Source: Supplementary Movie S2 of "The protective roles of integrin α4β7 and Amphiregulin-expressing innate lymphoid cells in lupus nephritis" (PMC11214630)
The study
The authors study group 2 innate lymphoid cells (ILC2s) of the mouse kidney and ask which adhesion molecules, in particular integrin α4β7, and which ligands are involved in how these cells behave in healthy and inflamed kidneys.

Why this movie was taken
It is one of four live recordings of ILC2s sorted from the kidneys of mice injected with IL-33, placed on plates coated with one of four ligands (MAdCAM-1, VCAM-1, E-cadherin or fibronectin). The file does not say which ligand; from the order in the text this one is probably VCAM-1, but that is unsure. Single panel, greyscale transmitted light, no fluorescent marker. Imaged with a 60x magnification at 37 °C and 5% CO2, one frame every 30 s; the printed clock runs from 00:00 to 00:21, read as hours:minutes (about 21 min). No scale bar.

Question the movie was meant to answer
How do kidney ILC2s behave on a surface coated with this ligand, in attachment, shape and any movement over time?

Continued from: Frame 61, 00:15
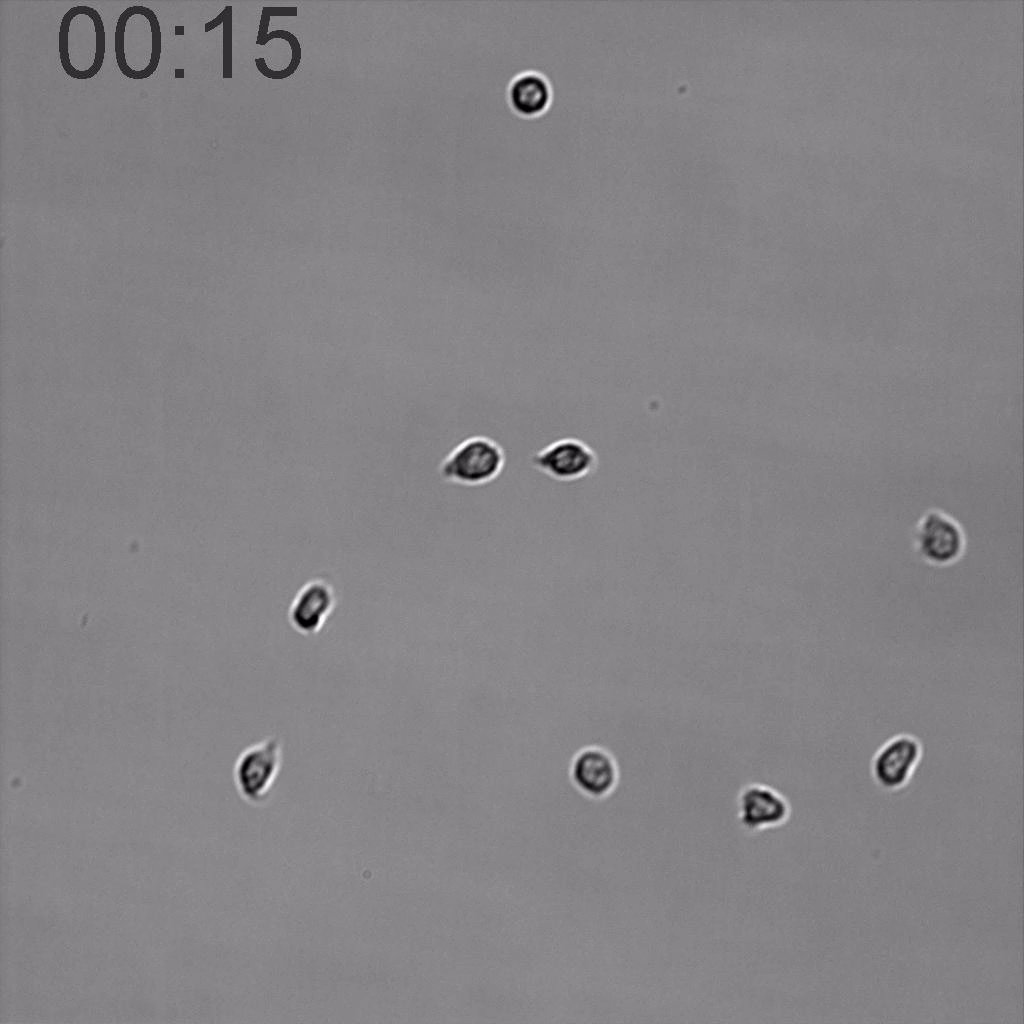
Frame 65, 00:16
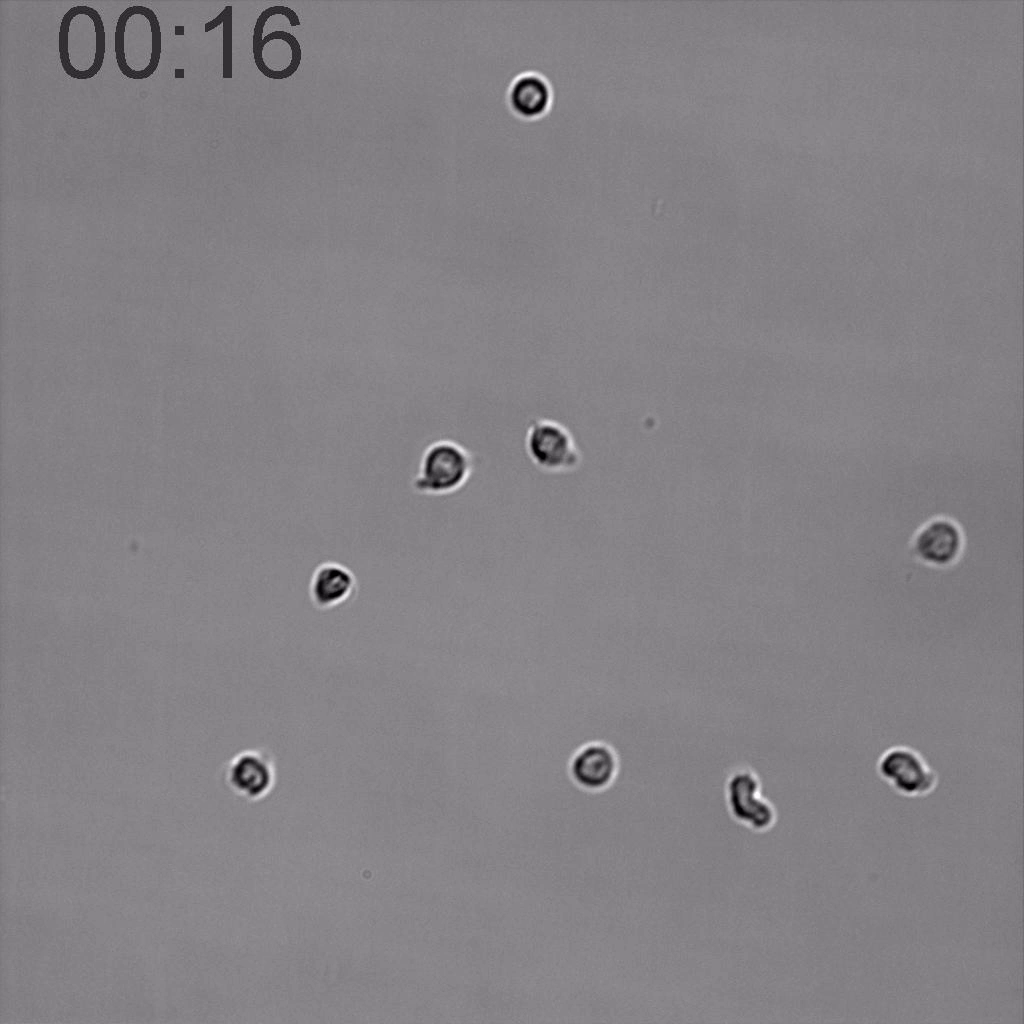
The ILC2s keep converting polarity into short bursts of travel, most clearly in the neighbouring pair. The left cell moves nearly a diameter toward its tapered tip, about two-thirds of that in the last 30 s, and a short process reappears ahead of it. The tip was therefore a usable front, and the pause looks like a delay before the body followed. The right cell flows into its own narrow front in one step, leaving a knobbed tail that then shortens, as expected if myosin II retracts the rear. The gap between the two widens overall, giving no support to attraction.

The upper left cell advances about four-fifths of a diameter in its first 30 s, then stalls and shortens into a wedge. Its lower neighbour absorbs its tail and rounds without travelling. The lower right cells reshape into bent, lobed forms with only small shifts, while the uppermost and ninth cells stay round and fixed, so protrusion still often yields little movement.

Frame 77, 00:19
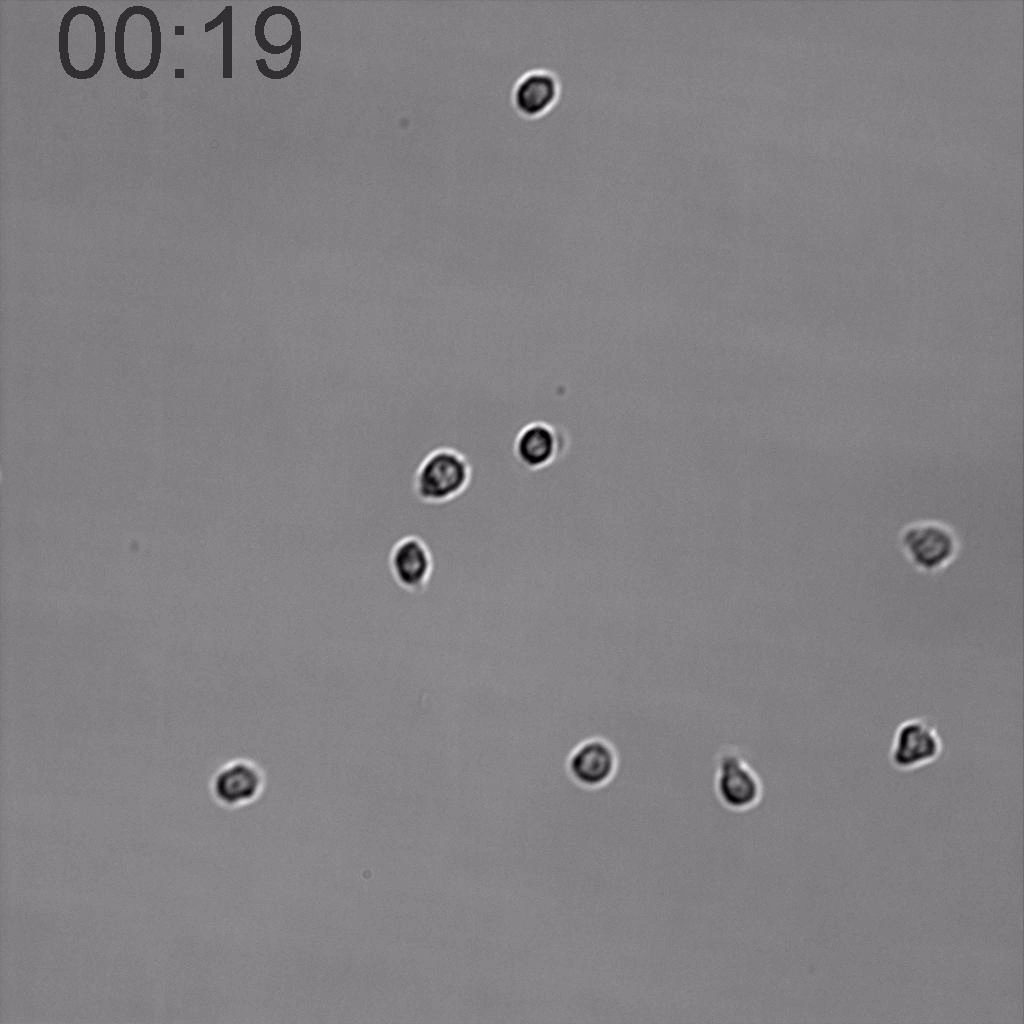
The upper left ILC2 makes the longest run so far, covering over two diameters in about two minutes. Its body follows a fine front process, the rear narrows into a tail, and the tail is then absorbed as the cell stops and turns its long axis. Front protrusion and myosin-driven rear release were probably well coupled, until the front failed to persist. It stops short of the pair, so contact did not halt it.

The pair's right cell alternates between a broad, pale shape and a compact, dark one, consistent with thin spreading and contraction, yet shifts only slightly. Its partner absorbs its tail nearly in place. The waisted lower right cell again rounds into one body, further weakening division, while its neighbour moves over half a diameter. The lower left cell creeps on by nearly half a diameter in the general direction it has kept since landing, a slower but steadier mode than the upper left cell's bursts.

The uppermost cell extends brief lobes and becomes oval for about two minutes without travelling. It may be starting to polarise, but firmer adhesion is unproven. The ninth cell stays round and fixed.

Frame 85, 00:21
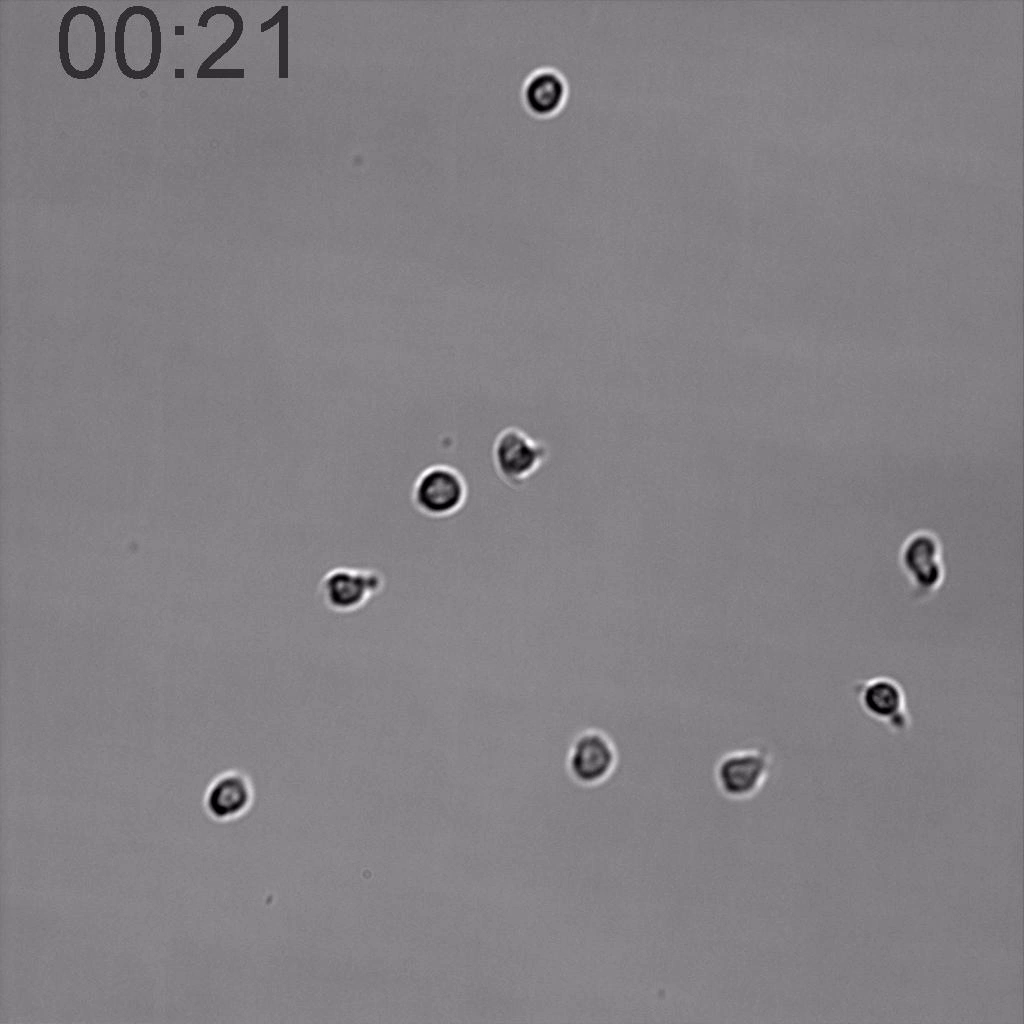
The ILC2s end the recording still cycling between polarised crawling and rounding. The upper left cell first rounds, then spreads into several lobes before one narrow front wins. Its body flows into that front, leaving a knobbed tail, and travels nearly two diameters away from the pair within about a minute and a half. Front selection followed by myosin-driven rear squeezing would produce this order. Since it had not touched the pair, contact repulsion need not explain the turn.

The right-hand lower cell covers about one and a half diameters in a steady direction, trailing a knob that suggests a rear still releasing. The seventh cell, lobed but nearly fixed for the last several minutes, becomes elongated and waisted and shifts about half a diameter. The lower left cell adds another half diameter or so along its usual path and now lies about three diameters from where it was first seen, the largest net displacement here. The neighbouring lower right cell reshapes with little travel. The uppermost cell is round again, weakening my suggestion that it was polarising; the ninth becomes only slightly oval.

This coating is therefore compatible with attachment and intermittent crawling without a shared direction, but not uniform spreading. Dependence on α4 integrins would require blocking or an uncoated control.

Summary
Kidney ILC2s on a single ligand, probably VCAM-1, crawl in short amoeboid bursts between pauses when they round up. A narrow front extends, the body flows into it, and the rear becomes a tail that is absorbed. Actin protrusion, integrin traction and myosin II contraction probably drive this cycle, though none is visible here.

At 00:00 six cells were already in mixed states, and by 00:01 some were crawling. A seventh cell settled by 00:03 and put out a lobe within about a minute. An eighth, first seen on the surface just after 00:06, moved most of a diameter by 00:09 while still sending out lobes. A ninth, landing by 00:10, stayed nearly round. The role of crawler passed between cells from 00:06, and reversals were common. The upper left cell ran over two diameters by 00:19, then almost two back by 00:21. Most cells lost direction repeatedly and ended two diameters or less from where they were first seen. The eighth was the exception: it crept about three diameters in roughly 15 minutes, mostly one way.

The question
The movie answers partly. On this coating, most ILC2s stay in place or crawl, continually change shape, and move intermittently without a shared direction. Comparing 00:00, 00:03 and 00:09 shows arrival and shape change; 00:16 and 00:21 show polarised cells with tails beside round, nearly stationary ones. Opposite movements, beside a ninth cell that stays fixed, argue against drift. None of the cells shows lasting, broad spreading.

Attachment strength was not tested. Suspended cells are carried many diameters per minute while settled ones hold position, which suggests some grip, but flow is slower near the plate. Two companion recordings contain cells that move further than any here, and a third shows mostly round, nearly stationary cells, so behaviour differs between recordings. Which ligand each represents is uncertain, and drift in them was not excluded. Without an uncoated surface or integrin blockade, the movie cannot show that α4β7 or α4β1 is responsible.

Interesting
First, runs often end in rounding or reversal, most clearly in the upper left cell: its path adds up to about sixteen diameters, including small shape shifts, yet it ends two from its start. The eighth cell instead kept a general heading. Fronts may be unstable without chemokine, leaving a local search, while weak flow could bias a slow cell. I am confident of the pattern, not the cause. Longer tracking with an actin reporter, with and without a chemokine gradient or flow, would test this.

Second, knobbed tails recur behind moving bodies, as at 00:16 and 00:21. Rear release may limit speed, or these may be ordinary uropods. Thin extensions also lead, so shape alone does not tell front from rear; confidence is moderate. Interference reflection imaging would show whether knobs stay attached, and ROCK or myosin II inhibition whether contraction frees them.

Third, the uppermost and ninth cells travel less than half a diameter net, while the seventh and eighth put out lobes soon after appearing. ILC2s may differ in integrin activation, but weak contact or poor health could explain this; confidence in the cause is low. Viability dye, active-integrin staining and gentle flow during imaging would separate these.

